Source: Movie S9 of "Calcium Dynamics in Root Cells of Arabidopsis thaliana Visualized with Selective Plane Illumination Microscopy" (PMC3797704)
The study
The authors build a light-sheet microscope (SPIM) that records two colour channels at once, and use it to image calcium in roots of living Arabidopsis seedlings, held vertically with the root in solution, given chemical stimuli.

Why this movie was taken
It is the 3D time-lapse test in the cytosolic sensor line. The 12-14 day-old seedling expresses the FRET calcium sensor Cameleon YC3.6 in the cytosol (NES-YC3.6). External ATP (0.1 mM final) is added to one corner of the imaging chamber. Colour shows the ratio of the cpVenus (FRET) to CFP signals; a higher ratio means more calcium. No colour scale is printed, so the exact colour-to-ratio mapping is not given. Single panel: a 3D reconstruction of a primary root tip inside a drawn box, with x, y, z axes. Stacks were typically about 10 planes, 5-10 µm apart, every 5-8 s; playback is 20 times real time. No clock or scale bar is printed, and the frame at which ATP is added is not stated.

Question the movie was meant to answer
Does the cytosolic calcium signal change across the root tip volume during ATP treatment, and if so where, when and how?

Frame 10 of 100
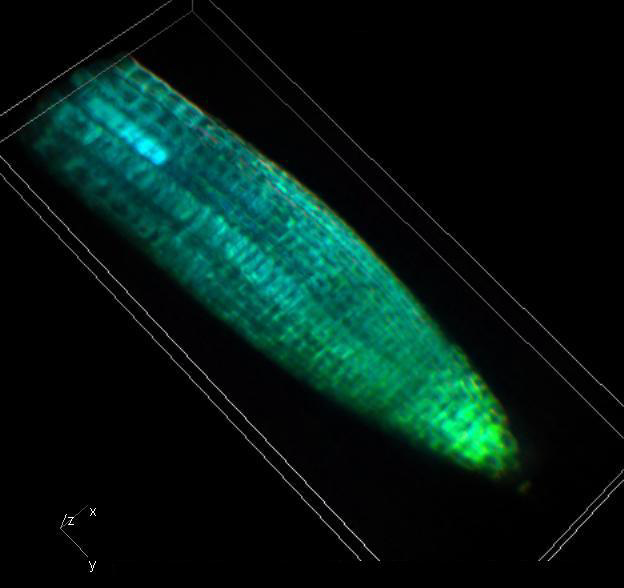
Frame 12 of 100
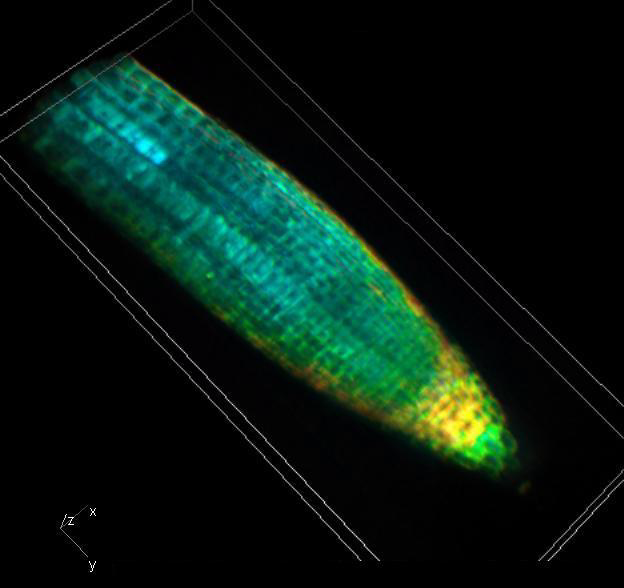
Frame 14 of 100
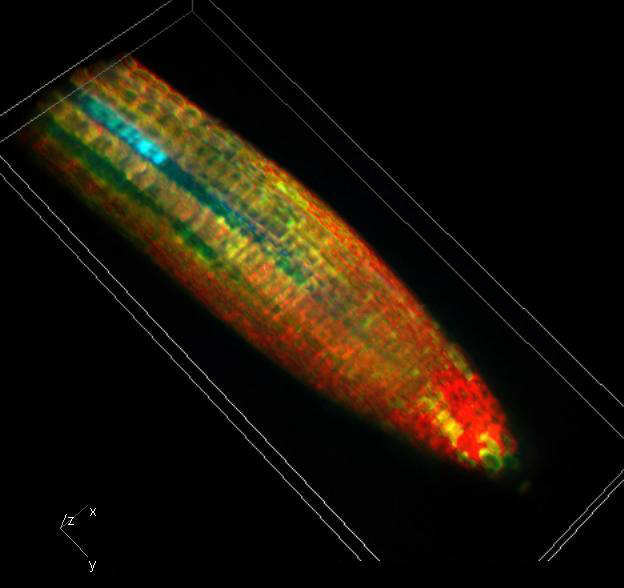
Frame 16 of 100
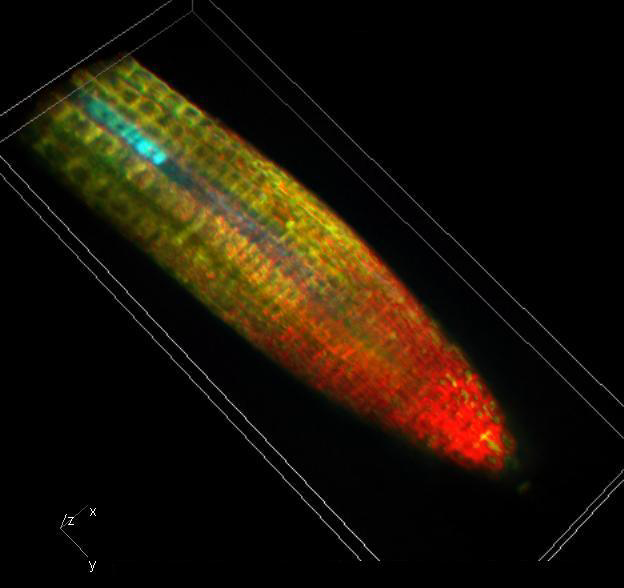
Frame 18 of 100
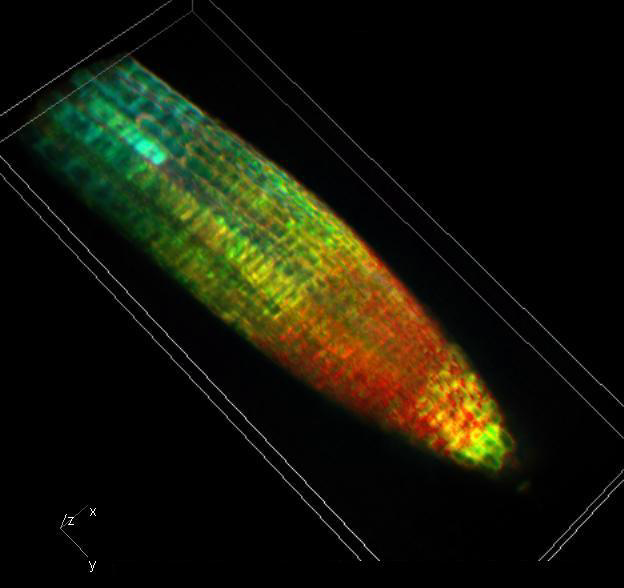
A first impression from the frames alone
Alternating responding and lagging files resemble the hair and non-hair epidermal pattern. Seen: at frame 14 two narrow low-ratio lines run lengthwise on either side of the strongly responding short-cell file, with high cells beyond them. Borders follow file edges. By 16 one low line has blended in, and the other lags longer. In the second response (frames 51-54) the short-cell file again rises steeply beside a low line. Established: Arabidopsis epidermal files alternate in fate, and future hair cells are shorter than non-hair cells. Inference: the short-cell file may be a hair-cell file with faster or stronger ATP entry. The movie shows no fate marker. Low files could instead lie in planes scanned before the rise arrived, because one stack takes 5-8 s.

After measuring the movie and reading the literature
Striped root calcium response is probably mostly depth
In one root, two narrow stripes lag when ATP makes calcium rise; one is probably inner tissue showing between surface cell rows, the other is unresolved, and nothing ties either to hair or non-hair cells.

What could not be tested comes first: the rendered movie cannot be re-sliced to place the stripes in depth, there is no hair-cell marker, and this is one root.

Seen. When ATP reaches the root, most older outer files change colour within one imaged stack, but two narrow lines beside a short-celled file do not. At frame 14 the red fraction (a colour proxy) is 0.47 in the short-cell file and 0.21 and 0.14 in lines A and B, all starting near 0.02. A lags clearly in 2 of 6 segments along the root and B in 3 of 6; these lags are 0.6-0.85 stack, below the sampling interval. Both lines are weak again in the second rise over part of their length.

It is not an alternating pattern. Only two lines lag, the files to the right rise together, and the lag fades along the same files nearer the tip.

Inferred. Depth is the better reading for B. B contains a bright cell group that Fig 6, apparently the same root mirrored, shows only in the deepest of six plotted planes, about 50 um below the first and near the root axis. It sits at a similar fraction of root width (0.43 movie, 0.40 figure). At frame 16 B has a mixed red-and-blue colour (0.63 against 0.06-0.28), as overlapping layers could give. In S7, a fixed plane, the centre rises about 15-20 frames after early outer bands, so scan delay is not required for such a lag.

Against this reading. The mixed colour is not special to B at frames 14 and 54. B's lag is about half that of the S7 centre. In S7 the outermost right-hand files of the older part lag the tissue just inside them in 2 of 3 segments, so a late surface file is possible. That matters for line A, which has no depth landmark; I rate A as inner tissue at only 50%. A dim or vacuolated surface file, scan delay, or a non-hair file all remain open for A.

The source paper reports cap cells first and deeper tissue later, but not stripes. The nearest other paper opened finds slower reaction in inner cell types using separate sensor lines; its trichoblast line responded earlier after solvent adaptation, which leaves a fate effect possible. No paper found compares neighbouring hair and non-hair files under ATP. The main content is ordinary: known inward spread, probably drawn as stripes by projection. Re-slicing the original stack at line A is the useful check.

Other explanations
1) Hair/non-hair fate (about 10% as main cause of both lines; more open for A). For: borders follow files, the middle file looks short-celled, low lines recur in the second response, and S7 shows that an outermost file can lag its inner neighbour by about 3-6 frames (2 of 3 segments on the right, 0 of 3 clearly on the left). Against: 2 low lines only, no regular alternation; lag vanishes along the same files nearer the tip; B contains a deep file. Tests it needs: fate marker (absent) and cell lengths (tried, unreliable).
2) Plane-scan delay as sole cause (about 10%; may contribute to A, whose lag is under one stack). Plane order is not available. Against: B is still low in the next stack and both stay low through several stacks of the second response; S7 shows lags in a fixed plane.
3) Dim or strongly vacuolated surface files with an unreliable ratio (about 20% for A). For: both lines are dim; local intensity and frame-14 colour correlate 0.42-0.50 after high-pass; the late S7 outer files are also dim (85-165 against about 210-250). Against: raw correlation -0.13 to -0.01, A reaches its neighbours one stack later, and the bright cells in B are among the least responsive.
4) Drift, focus or bleaching: unlikely by eye, structures stay in place; not measured separately. Duplicate frames affect timing only.

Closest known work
Nearest: PMC3797704 (opened, source): inward spread of the ATP response. Left as new: only that two file-shaped low lines appear in the 3D rendering, which is mostly explained by that spread.
PMC7503278 (opened): GCaMP3 lines for trichoblast, epidermis/cortex, cortex, endodermis, columella. Same: ATP response, reaction time 'delayed in lines where GCaMP3 was expressed in inner cell types', with the authors' own small-sample caution. Differs: separate lines, no neighbouring hair and non-hair files in one root. Its trichoblast line gave a small ATP rise like the solvent control, but after solvent adaptation an earlier strong response than UBQ10 or PIN2 lines; that mildly favours a fate effect and does not settle it.
PMC10286661 (text searched with no match; abstract): ATP-induced waves from the root apex.
PMC9211375 (opened): CNGC2 and the epidermal ATP response; passages returned make no file-type comparison.
PMC4513926 (not opened): PIN2 in tricho- and atrichoblasts; no calcium in the abstract seen.

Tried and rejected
Autocorrelation for cell lengths: weak, inconsistent, not used. Intensity-colour correlation: moderate only after high-pass, absent raw. Kymographs of S5 and S6: mainly radial depth; S6 has weak central change, below threshold at the centre, with a shift of only 2-4 frames. S8 zooms: red and green nuclei intermingle at frames 20-24; the green group is central and yellow by 28, and the projection mixes depths, so neither reading is proved. Searches gave no direct test of hair/non-hair calcium timing.

